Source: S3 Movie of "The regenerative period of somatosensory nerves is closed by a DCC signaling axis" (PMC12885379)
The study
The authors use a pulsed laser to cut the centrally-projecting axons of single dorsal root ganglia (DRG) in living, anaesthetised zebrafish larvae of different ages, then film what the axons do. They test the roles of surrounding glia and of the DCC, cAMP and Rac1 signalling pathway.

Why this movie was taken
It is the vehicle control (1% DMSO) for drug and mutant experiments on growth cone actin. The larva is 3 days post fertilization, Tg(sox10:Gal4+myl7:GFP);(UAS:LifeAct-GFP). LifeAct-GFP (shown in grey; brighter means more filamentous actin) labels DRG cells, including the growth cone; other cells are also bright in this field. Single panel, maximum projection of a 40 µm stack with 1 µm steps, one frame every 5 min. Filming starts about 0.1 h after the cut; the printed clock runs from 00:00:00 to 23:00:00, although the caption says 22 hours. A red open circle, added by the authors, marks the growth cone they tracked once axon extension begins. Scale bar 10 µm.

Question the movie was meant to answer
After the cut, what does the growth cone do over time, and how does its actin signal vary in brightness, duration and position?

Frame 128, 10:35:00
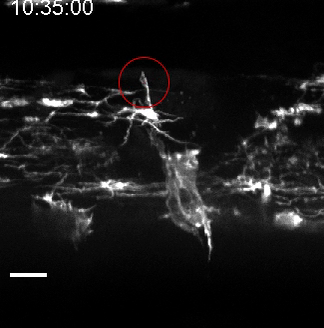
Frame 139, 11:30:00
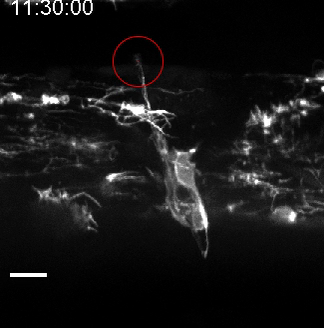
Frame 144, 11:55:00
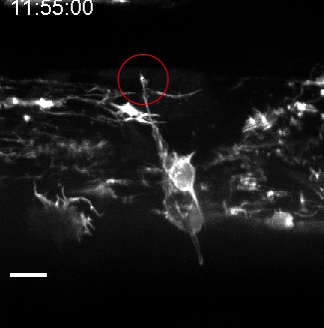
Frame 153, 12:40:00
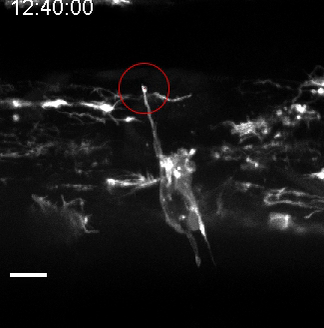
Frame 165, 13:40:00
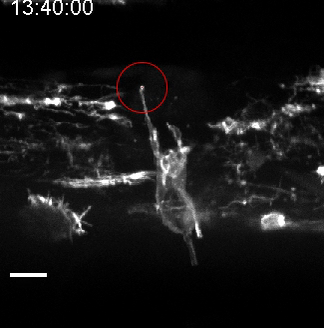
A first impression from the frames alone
Thin lengthwise arm beside the axon could be a short-lived central branch, not tract glia. A thin lengthwise process runs roughly 10 to 15 µm from the axon shaft, clear at 11:55 and 12:25. It still meets the shaft at 12:40, when the star-shaped cell's arms on the other side have largely withdrawn. It then shortens to a bright-ended stub at 13:05 and breaks into puncta. My notes assigned it to a tract or glial process. Since it outlasts the star cell at the shaft, it may instead be an attempted lengthwise branch of the regenerating axon that was pruned. That would weaken the conclusion that this axon never turned lengthwise. Projection overlap could equally mimic a branch.

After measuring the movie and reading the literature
Apparent axon side branch is a passing process
In one movie, a thin arm that looks like a short-lived side branch of a regrowing zebrafish sensory axon is better explained as a fine process from cells to its left that crossed the axon's line of sight and pulled back about two and a half hours later.

The test that would settle this, single z-planes or a second colour, cannot be run: only a projection in one colour is available. What follows is one event in one movie.

After the cut, this axon regrew towards the spinal cord. Between about 10:35 and 13:20 a thin lengthwise arm appeared on its right, just behind the growth cone. The first reader asked whether it was a central branch that the axon tried and lost, which would matter because control axons at this age are thought not to turn lengthwise.

The arm is real. It reached about 18 µm by frame 137, then shortened by 9 µm in 35 min and vanished by frame 162. It did not break into puncta; those dots were there before it.

Its origin is the key point. A branch made by the axon needs no matching process on the other side of the shaft. There is one. A fine process from the left-hand tract reached the shaft at frames 120-127, while the right was at or near background. A left ridge at the arm's height was present in 0 of 8 frames before the arm, 16 of 16 during frames 145-160, and 1 of 10 after. The two sides were level to half a pixel, and on withdrawal the right faded first. In another movie, where an axon did turn lengthwise, no opposite partner was found in 0 of 12 frames.

Some results go the other way. Left ridges lie near 28% of shaft heights by chance, and successive frames are not independent. Four of 17 frames between 128 and 144 show no left ridge, where the red circle and the star cell cover part of the gap. Late on, the left piece is several times weaker than the arm. A coincidence of branch and tract process is therefore not excluded.

The star-shaped cell does not help the branch reading: it lies lower, so outlasting it says nothing about the axon. The same tract sent another long process across the field later.

Who owns the process is untested. An oligodendrocyte-lineage cell is likely, because such cells carry this label and send thin projections to the entry zone, but no soma was traced; a spinal neuron or neighbouring axon remains possible.

The source passages found, Figures 4, 5 and 6 and the reviewer response do not show or discuss the arm. A brief prong at frames 147-151 cannot be assigned. This arm gives little reason to doubt that the axon never turned lengthwise, and is a reminder that the label marks more than the axon.

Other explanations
1. Short-lived central branch of the axon, pruned, with a tract process meeting it by coincidence. About 9%. For: the arm meets the shaft in projection, shortens towards it, and is brighter than the left segment late on. Against: left partner first, level, and present in 16 of 16 frames, gone with the arm. Not formally excluded. The S12 turn is at the tip with the growth cone at its end, but that is a single case under pa-Rac1 and rp-cAMP, so it does not show what a pruned control branch would look like.

2. Arm of the star-shaped cell. Under 4%. The star lies about 10 px lower and withdraws left while the arm persists.

3. As to owner: a neighbouring DRG central axon or spinal neuron instead of glia. About 30%. The label cannot separate these.

4. Noise, drift or duplicated frames. Under 1%.

Separate minor item: a prong about 3 µm long just right of the shaft at fr 147-151. It could be a growth-cone filopodium or part of the passing process; cannot tell.

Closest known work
Nearest: PMC9207214 (opened). Same: Tg(sox10:gal4;uas:lifeact-gfp), stacks every 5 min, oligodendrocyte progenitors sending thin projections that contact the DREZ in 6 of 6 animals; it states that oligodendrocytes and sensory neurons both carry LifeAct. Differs: uninjured, 48-72 hpf, contact with the DREZ rather than passing a regenerating axon. What is left as new: one likely instance beside a cut axon, and only if the owner is such a cell.

PMC6996490 (opened at keyword passages): same injury, line and age. Control axons reach the DREZ and retract; Taxol-treated axons form anterior and posterior projections. No pruned lengthwise branch in controls in the passages read.

PMC4181976 (opened at keyword passages): progenitor processes extend and retract within minutes at the motor exit point. Same behaviour, different site.

PMC7523326 and PMC6362287: abstracts only.

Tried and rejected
A first gap-ridge measure used a window that caught the star cell and lost the shaft at fr 155-159; rejected and redone with interpolated shaft position, then recounted with a sheared frame and a chance estimate. In fr 129-144 the red circle covers up to 41% of the left gap and the star cell intrudes, so the argument rests on fr 112-127 and 145-171 (circle present only at fr 147-149). Automated arm detection before fr 129 and after fr 160 picked up only background puncta. Brightness transfer across the shaft was not used because the arm saturates. In the S12 comparison, the turned side gave a ridge in 10 of 12 frames, some of which may be tract processes rather than the axon.

